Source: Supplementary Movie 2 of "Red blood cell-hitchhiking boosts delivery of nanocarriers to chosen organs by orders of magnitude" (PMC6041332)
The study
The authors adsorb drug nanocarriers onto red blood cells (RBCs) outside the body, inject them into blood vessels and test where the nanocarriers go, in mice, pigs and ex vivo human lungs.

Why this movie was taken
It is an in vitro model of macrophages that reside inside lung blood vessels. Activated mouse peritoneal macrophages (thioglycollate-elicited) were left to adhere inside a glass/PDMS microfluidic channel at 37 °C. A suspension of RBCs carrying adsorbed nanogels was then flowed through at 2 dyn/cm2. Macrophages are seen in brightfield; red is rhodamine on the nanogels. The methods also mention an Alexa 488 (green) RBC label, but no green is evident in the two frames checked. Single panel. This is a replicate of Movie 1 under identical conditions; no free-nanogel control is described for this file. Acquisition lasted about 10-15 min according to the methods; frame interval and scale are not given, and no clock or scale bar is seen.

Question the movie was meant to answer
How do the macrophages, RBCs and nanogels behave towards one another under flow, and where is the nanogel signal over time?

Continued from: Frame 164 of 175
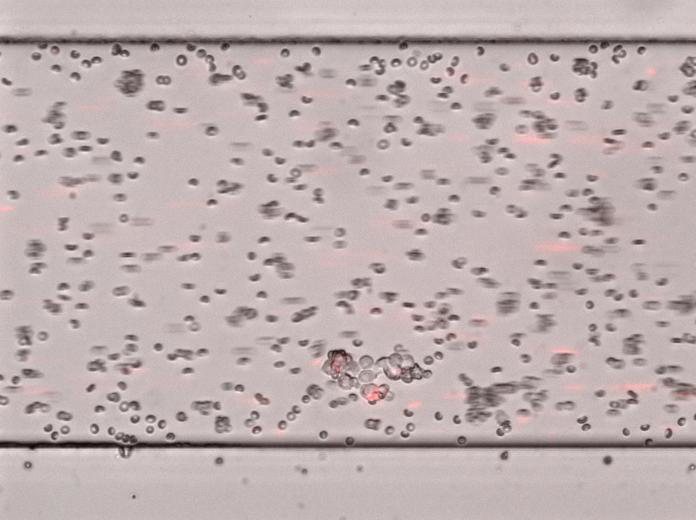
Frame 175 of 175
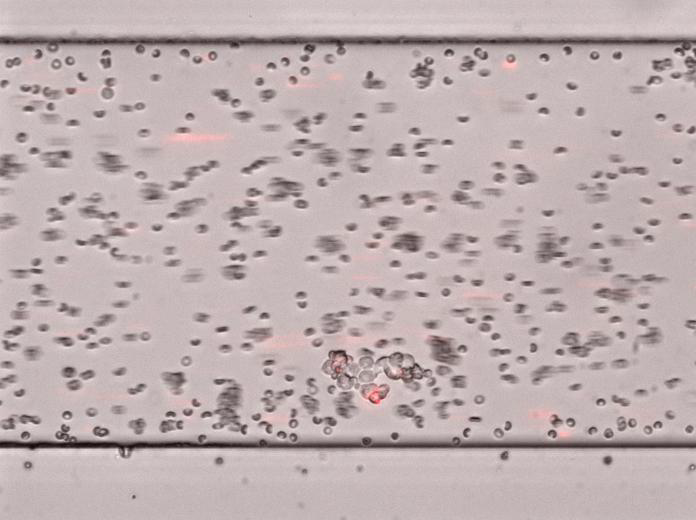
The macrophage island ends the movie still gripping nanogel, and the protruding site gains a little more in the last frames. Rhodamine passes just upstream of that site with an RBC clump at frame 168, but the site is no brighter at 169 or 170. At 171 a dark RBC-like body lies on the site itself, and at 172 RBCs over it carry several bright rhodamine spots. By 173 the site is uncovered again, and it stays roughly two-fifths stronger through 175 than at 169 and 170. That fits transfer during a visible RBC contact, although much of the signal sits on the small rounded body at the tip, which may itself be a tethered RBC.

Both ends keep weaker rhodamine. RBCs over the middle macrophages at 168 and 171 leave them unlabelled, while small RBC-like bodies at the downstream tip stay put.

Across the movie, most RBC contacts are brief while nanogel accumulates at a few sites and lasts, and a few RBC-like bodies are retained at those same sites. Macrophages therefore probably strip nanogel from some passing RBCs and hold others with their cargo, but free aggregates may contribute, and without a free-nanogel control their shares are unknown. No RBC engulfment was visible, and nanogel internalisation remains unresolved.

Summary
Macrophages in lung vessels sample passing blood through particle-binding receptors, while RBCs normally flow by, partly because CD47 restrains their engulfment. Here a small, rounded macrophage island starts without RBCs or nanogel (frame 1). Its raised end swings downstream at frame 4, then the island stays anchored. RBCs arrive from frame 5, and rhodamine streaks pass soon after. RBC-like bodies land at the upstream end at frames 35–36, and one upright body stays there; most other RBCs leave.

The first lasting rhodamine appears on the protruding site at frames 52–53, largely on RBC-sized bodies held there as well as on the macrophage's edge. Signal follows at the downstream end from frame 70 and the upstream end from 89, where it roughly doubles by 125. The protruding site then steps up about two and a half times at frame 134 and gains a little more at 171–172. Free RBCs turn over quickly throughout, but RBC-like bodies also accumulate at all three sites. The middle macrophages remain unlabelled. No RBC engulfment or lamellar spreading is visible.

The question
The movie answers this partly. Most RBC contacts with macrophages are brief, a few RBC-like bodies are held, and nanogel signal moves from absent (frame 1), to passing streaks, to lasting signal at three places on the island (frames 89–175). At frames 52–53, 70, 133–134 and 171–173, signal remains or strengthens after RBCs touch a site and leave. Together these support nanogel transfer from RBCs to macrophages, alongside capture of RBCs with their cargo. However, no single transfer was followed. The replicate suggests that the two channels are captured in turn, so overlap between moving RBCs and rhodamine neither proves carriage nor excludes free aggregates. Without a free-nanogel control, the carrier's contribution is unknown; internalisation is unresolved.

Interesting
Nanogel capture is patchy: the middle macrophages stay unlabelled through repeated RBC contacts, while the island's outer sites retain signal (confident). The replicate movie is similar, with one macrophage cluster strongly labelled and isolated macrophages pale. The cells may differ in receptors, viability or local flow. Receptor and viability staining, plus reversed flow, would separate these.

Gains are mostly sudden: the protruding site brightens within single frames (53, 134 and 172), each with RBCs on or beside it. This suggests delivery in a few heavily loaded packets rather than steady uptake from many RBCs (moderately sure). Whether a packet is a loaded RBC or an aggregate could be settled with simultaneous RBC and nanogel imaging at higher frame rate.

RBC-sized bodies stay at the island, with strong rhodamine at the protruding site but little at the downstream tip, where more gather at frames 73–83 and 137–139. They could be nanogel-tethered RBCs, mechanically lodged RBCs or small macrophages. Nanogel need not be the glue: lysozyme-dextran nanogels did not agglutinate mouse RBCs in one study (PMC5785499). RBC membrane labelling with confocal imaging, bare-RBC controls and stepped shear would show what holds them.

